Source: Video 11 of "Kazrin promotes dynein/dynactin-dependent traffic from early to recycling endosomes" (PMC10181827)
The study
The authors made mouse embryonic fibroblasts lacking kazrin (kazKO MEFs) by CRISPR-Cas9, put back GFP-tagged constructs with an inducible lentiviral system, and examined traffic of internalized material through endosomes.

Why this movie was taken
It compares three kazKO lines side by side, as labelled: left, GFP-kazrin C (full length); middle, GFP alone (control); right, GFP-kazrin C-Nt (lacking the C-terminal predicted disordered region, amino acids 161-327). All constructs are expressed at low levels. The white signal is Texas Red-transferrin, a fluorescent cargo taken up by cells; the GFP constructs are not what is displayed. Cells were loaded at 16 °C so that cargo accumulates in early endosomes, then imaged immediately after the shift to 37 °C with medium containing unlabelled transferrin. Each frame is a maximum-intensity projection of a confocal (spinning disk) Z-stack; stacks were taken every 3 s for about 90 s. Each window is 42.5 × 42.5 µm. No clock or scale bar is visible in the frames supplied.

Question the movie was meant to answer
How do transferrin-loaded endosomes move in kazKO cells expressing each of the three constructs, and does their movement differ between them?

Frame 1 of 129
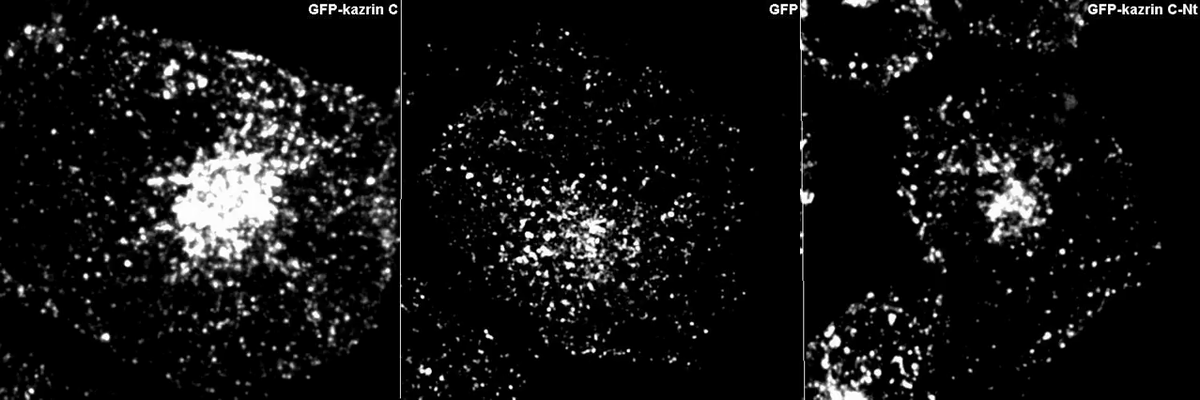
These fibroblasts take up transferrin bound to its receptor through clathrin-coated pits and deliver it to early endosomes. In mammalian cells generally, dynein carries such endosomes along microtubules toward the centrosome, where transferrin enters the pericentriolar recycling compartment, while kinesins pull outward. Loading at 16 °C holds cargo in early endosomes, and warming to 37 °C restores transport; unlabelled transferrin in the medium prevents further labelled uptake. The experiment asks whether kazrin helps drive this movement, possibly by linking endosomes to the motor machinery, and whether its C-terminal disordered region is required.

The three cells already differ at the start. With full-length kazrin C, transferrin is packed into a dense central mass, probably around the centrosome, with elongated carriers at its rim and many separate endosomes reaching the cell edge. With GFP alone, discrete endosomes remain scattered, only loosely concentrated near the centre. The C-Nt cell has a small, looser cluster and many endosomes left at its margin. Full-length kazrin may therefore favour inward gathering, during loading or just after warming. But this is one main cell per condition, uptake may differ, the kazrin C mass is saturated, and a still frame says nothing yet about motion.

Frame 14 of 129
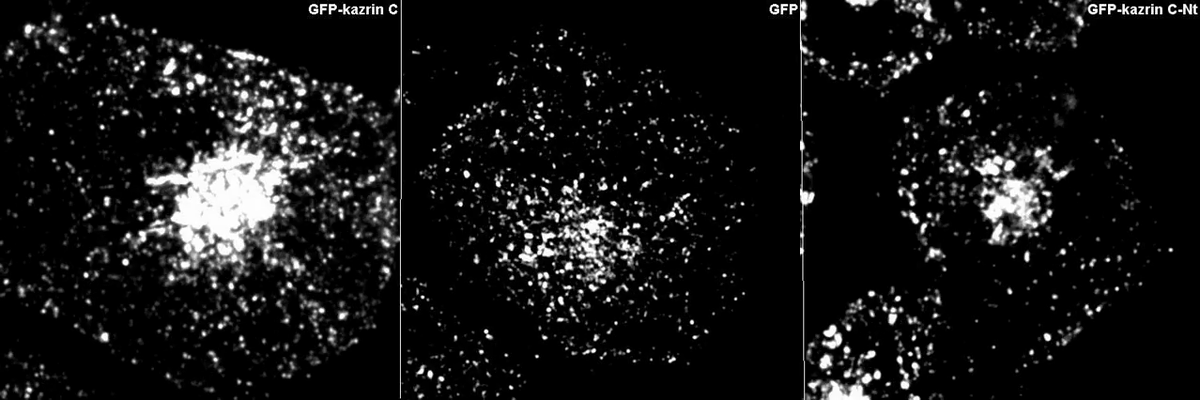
Transport looks under way in the full-length kazrin C cell: around its central mass, transferrin carriers have drawn out into longer, straighter spokes, clearest on the side facing the sparse cytoplasm, where two separate pieces have joined into one line. Endosomal membrane pulled along microtubules that converge on the centrosome would probably look like this, but these samples cannot show whether cargo is moving in or out, and a row of vesicles could pass for a tubule.

In the GFP control, the population stays as scattered as before. About 70% of its outer endosomes have kept their places over these 9 s, and over 90% along one margin, while a minority shift without net gathering.

In the C-Nt cell, endosomes along the margin facing its neighbours hold position about as often as those of the GFP cell, so this is no special sign of tethering by the truncated protein. The kazrin C cell's outer endosomes change places slightly more, with about 60% holding. The C-Nt cluster rearranges and a nearby carrier lengthens, so transport is not abolished. Its brief brightening affected the whole cell and largely reversed, probably a focus change rather than cargo arrival. No cell shows clear net clearance of its periphery yet.

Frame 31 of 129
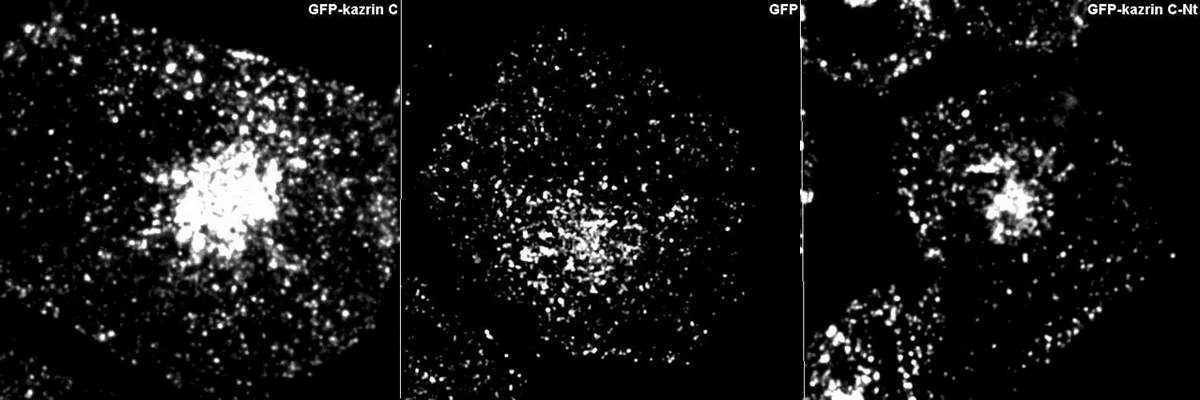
In the full-length kazrin C cell, transferrin carriers around the central mass are being remodelled rather than simply drawn inward. The most prominent spoke stayed continuous at first, then broke into a row of beads: its outer end held its place while the material nearest the mass gathered into a bright body, and this arrangement persisted. A smaller spoke nearby also broke into separate spots. Tubule pearling or fission under motor pull could do this, as could closely packed vesicles spreading along one microtubule track; the stationary tip argues against retraction of the whole carrier. Endosomes along the opposite rim became harder to separate from the mass, perhaps by moving in, though saturation and overlap prevent proof.

Most outer endosomes of the GFP cell keep their places over these 12 s, and the rest shift locally without gathering. In the C-Nt cell, an elongated carrier forms beside the cluster, so some transport machinery still works, while about 80% of the endosomes along the margin facing neighbouring cells stay put, much as in the GFP cell. The kazrin C cell's outer endosomes are the most changeable, with only about half holding position. The periphery has not clearly emptied in any cell.

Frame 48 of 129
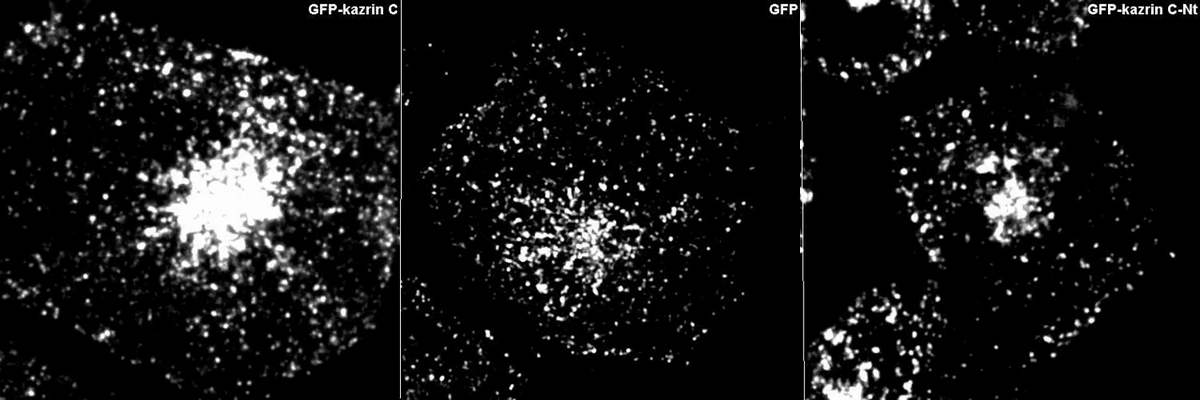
In the full-length kazrin C cell, transferrin carriers at the edge of the central mass keep extending and breaking up while the mass stays in place. A finger on its upper side lengthened, then gave way to separate spots. Later, a pointed projection grew toward the sparse cytoplasm and short radial fingers sharpened underneath. Such turnover fits motors pulling endosomal membrane along centrosome-focused microtubules, with fission releasing pieces. The outermost bead of the broken spoke drifts about 0.7 µm away from the mass, so at least some of this cargo moves outward.

In the GFP control, central endosomes now form a small, radially aligned focus, present over several successive samples and most ordered near the end of this interval. Without kazrin some centripetal organisation probably still occurs, but it remains loose and the periphery stays populated.

In the C-Nt cell, the elongated carrier beside the cluster shortened into a compact body, by retraction, fission or reorientation, without clearly merging with the cluster. Many endosomes at the margin facing neighbouring cells still hold position, but so do most outer endosomes of the GFP cell, so their stillness is no measure of how well this construct supports inward transport.

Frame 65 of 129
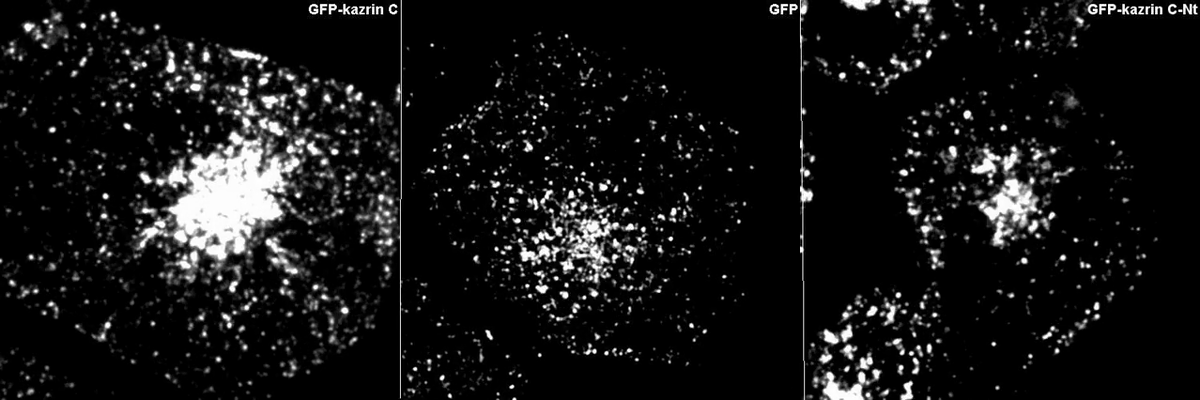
In the full-length kazrin C cell, transferrin-bearing membrane is drawn into thin, straight carriers on the side of the central mass facing away from the crowded upper edge. Scattered and curved elements there first align into a line, become two nearly parallel radial strands, then turn patchier. The main line ends on a bright body that stays within about half a micrometre of one place, as if the strand were anchored there. A fainter strand appears nearby later. Straight strands aimed at the mass fit motors pulling endosomal tubules along centrosome-focused microtubules, though vesicles lining up on a shared track would look similar, and the net direction is unresolved. Meanwhile the short fingers beneath the mass round up into compact bodies, and the pointed projection shortens, so these extensions are transient.

The GFP-alone cell loses the radial alignment of its central focus, but the cargo does not disperse: the share of its transferrin signal lying within 4 µm of the centre stays slightly above its starting level. In the C-Nt cell, the central cluster and its neighbouring body become a looser group. Endosomes along the margin facing neighbouring cells largely stay put, while about half of those along the opposite margin change position, so the C-Nt periphery is not uniformly still.

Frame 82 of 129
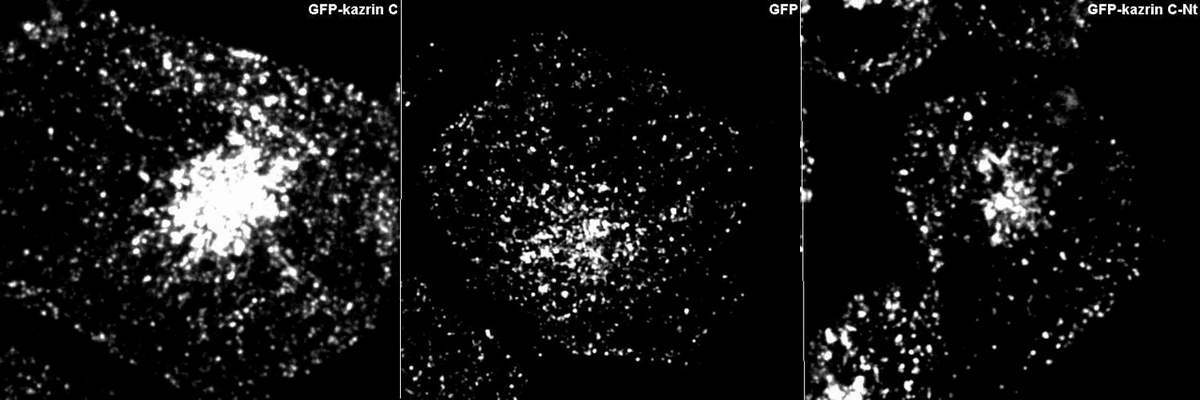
In the full-length kazrin C cell, transferrin-bearing membrane is redistributed along the radial strands rather than simply pulled into the mass. The paired strands facing away from the crowded edge narrow toward one line, and the body already sitting at its outer part swells, then narrows again without leaving its place. The material at the strand's inner end begins to shift outward toward this body. Motors pulling in opposite directions, or an endosome held on a shared microtubule, could keep the outer body still; overlapping vesicles could add to the swelling. The older beaded carrier condenses into a short rod and then separates into spots, while a finger lengthens again beneath the mass. Rod-shaped endosomes nearby barely move, so even with full-length kazrin not all endosomes are transported at once.

Most outer endosomes of the GFP control hold position around a loose central concentration. The C-Nt cluster opens into a looser, branched group and its core dims by roughly a tenth while the cell's outer signal hardly changes, as if some cargo left the centre, though a focus change could contribute. The margin facing its neighbours also rearranges, with only about half of its endosomes keeping their places. None of the cells clearly empties its periphery.

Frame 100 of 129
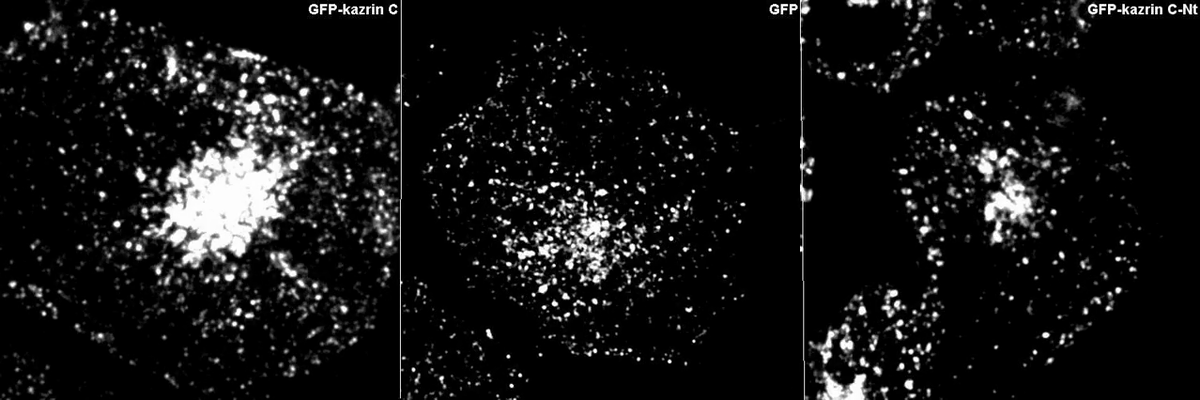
In the full-length kazrin C cell, one endosome is now seen travelling inward. It runs along the line of the strand facing away from the crowded edge, from beyond the strand's outer end toward the bright body there, covering about 2.6 µm in 12 s (roughly 0.2 µm/s) while that body stays still. A thin filament reaching out from the body points along the same path. Meanwhile the strand separates from the mass and its inner end drifts outward toward the same body, more slowly, so the strand ends up shorter. Cargo thus converges from both sides on a fixed point outside the mass, as opposing motors or an anchored endosome on a shared microtubule could produce. Elsewhere, a radial projection toward the crowded side extends, then gives way to separate elongated pieces and spots, and beneath the mass a finger reaches outward and shortens again.

Most GFP-alone outer endosomes hold position (about 80%) around a loose centre that does not condense further. In the C-Nt cell, the branched cluster partly tightens into a compact lower body with a smaller group above it, so its loosening was not progressive; its marginal endosomes hold position less often than those of the GFP cell. No cell shows clear peripheral clearance.

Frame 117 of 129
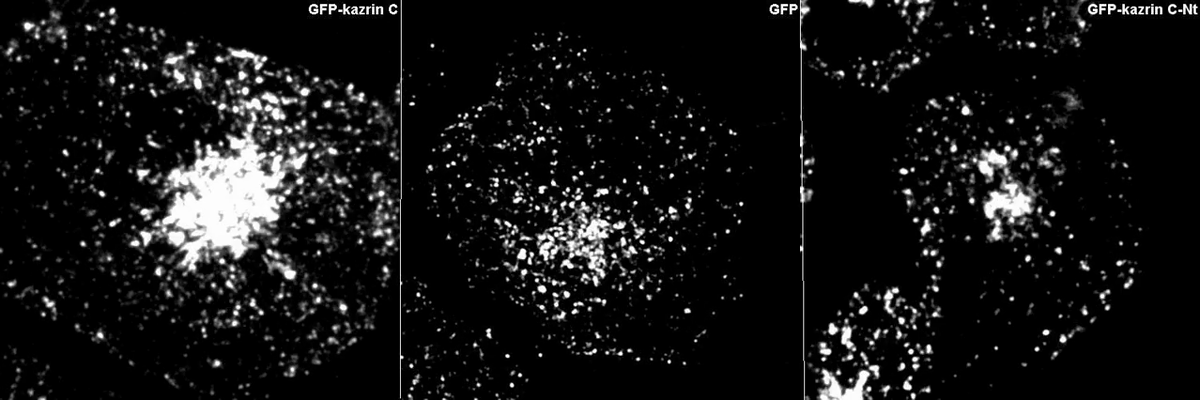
In the full-length kazrin C cell, cargo gathers at the fixed body outside the mass instead of passing straight into it. The inward-moving endosome is no longer separate and has probably reached that body; the strand then condenses into a short, bright rod, with a thin parallel strand briefly visible beside it. It ends as a bright body at the same place, trailing faint strands back toward the mass. Fusion, or docking too close to resolve, could explain the gathering, and a tubule thinning behind an anchored endosome could explain the trailing strands; separate vesicles sharing a track remain possible. A thin, straight link also appears between the mass and the endosomes on the crowded side and then breaks up into a short row of spots, while the fingers beneath the mass sharpen into spikes again.

Most outer GFP-alone endosomes keep their places around their loose centre, without forming comparable spokes. The C-Nt cluster keeps its two-part layout with only small internal shifts, and about two thirds of its marginal endosomes hold position, similar to the GFP cell. Long radial carriers thus remain most evident with full-length kazrin, consistent with a C-terminal contribution, but one main cell per condition cannot establish it.

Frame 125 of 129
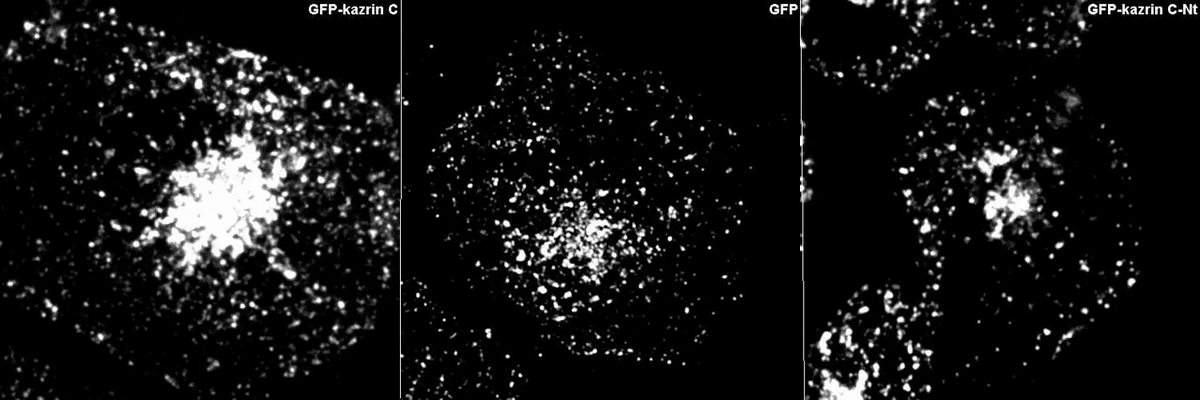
In the full-length kazrin C cell, transferrin-bearing membrane around the central mass is still being rearranged, but the tip of the strand facing away from the crowded edge does not run inward. A row of beads bridges the gap between the mass and the bright outer body, then curls into a patchy, looped group close behind the body, which stays put. An anchored or stalled endosome with membrane moving along the track behind it would do this; so would vesicles sharing one track. The projection toward the crowded side sharpens, then broadens at its base with a separate spot beyond it, and the spikes beneath the mass round into blobs, probably by retraction or fission.

In the GFP cell, about 90% of the outer endosomes hold position over these last 6 s. In the C-Nt cell, the two-part cluster persists and about three quarters of the marginal endosomes hold position, while some form a short streak along the edge rather than toward the centre. Over the whole movie, the cells differ in central clustering and radial carriers, and outer endosomes change places least in the GFP cell; individual movement was seen in both directions, but net inward flux remains unproven.

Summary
Transferrin-loaded early endosomes are generally moved by dynein toward the centrosome and by kinesins outward; warming to 37 °C restores this transport. The 129 frames hold 30 separate stacks, one every 3 s, each repeated four or five times; times below follow from this.

With full-length kazrin C, a dense, probably pericentrosomal mass was present from the start and stayed in place. Radial carriers around it repeatedly extended, beaded and broke up: an early spoke became a row of beads by frame 31 (21 s), and parallel strands formed by frame 65 (45 s). Cargo then converged on a fixed body at the outer end of one strand: an endosome ran inward toward it, about 2.6 µm in 12 s (frames 82–100), while the strand's inner end drifted outward. Motors stretching endosomal membrane would explain this, and the tension they provide is thought to support fission [PMC4021352]; vesicles sharing tracks remain possible.

Most outer GFP-alone endosomes held position around a loose centre, which became radially ordered near frame 48 (33 s), then lost that order. The C-Nt cell's small cluster loosened and its core dimmed slightly, then became two-part by frame 100 (69 s). No periphery clearly emptied.

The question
The movie answers partly. Endosomes move in all three cells, but differently. Full-length kazrin C accompanies a dense centre, long radial carriers (frames 31, 65, 125) and the fastest change of positions: after 30 s only about a third of its outer endosomes were still in place, against more than half with GFP alone. C-Nt was mixed: nearly half stayed along one margin and about a fifth along the opposite one. This is consistent with kazrin promoting transport, with a C-terminal contribution mainly to the central organisation. However, endosomes that could be followed showed no net inward shift in any cell, large steps being equally frequent inward and outward. Early endosomes can move at several µm/s in other cells [PMC3167862], so fast runs would be lost between stacks 3 s apart. The central mass existed at frame 1, its saturation hides arrivals, and one main cell per condition cannot separate construct effects from differences in uptake, shape or expression.

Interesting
1. Some radial carriers in the kazrin C cell had outer ends that stayed put while the membrane behind them changed. One outer body stayed within about half a micrometre for nearly a minute (frames 48–125) as cargo converged on it from both sides; the tip of the early spoke held while the spoke beaded, then drifted outward. An anchored endosome or opposing motors could do this. Confidence is high for the pattern, low for the cause. Faster single-plane imaging with labelled microtubules, with dynein or kinesin inhibited, would test it.

2. Outer endosomes were stillest in the GFP-alone cell, where along one margin over 80% kept their places for 30 s. Without kazrin, peripheral endosomes might engage motors less often, or stay tethered to cortical actin, as myosin-Vb is proposed to do for transferrin endosomes in other cells [PMC2533098]. Confidence is high for this cell, low for a general effect: in the study's enlarged companion windows, GFP and kazrin C cells overlap, and only one of four C-Nt windows is nearly still. Tracking many cells matched for expression, with and without actin disruption, would test this.

3. The GFP-alone cell formed a radial focus around frame 48 and lost its alignment by frame 65, yet the share of signal within 4 µm of the centre rose by about a tenth over the movie and did not fall back. In the C-Nt cell that share fell by about a tenth. Some central gathering may therefore occur without kazrin, with kazrin favouring long radial carriers; focus changes could contribute. Confidence is low. Measuring directed runs relative to a labelled centrosome would test this.

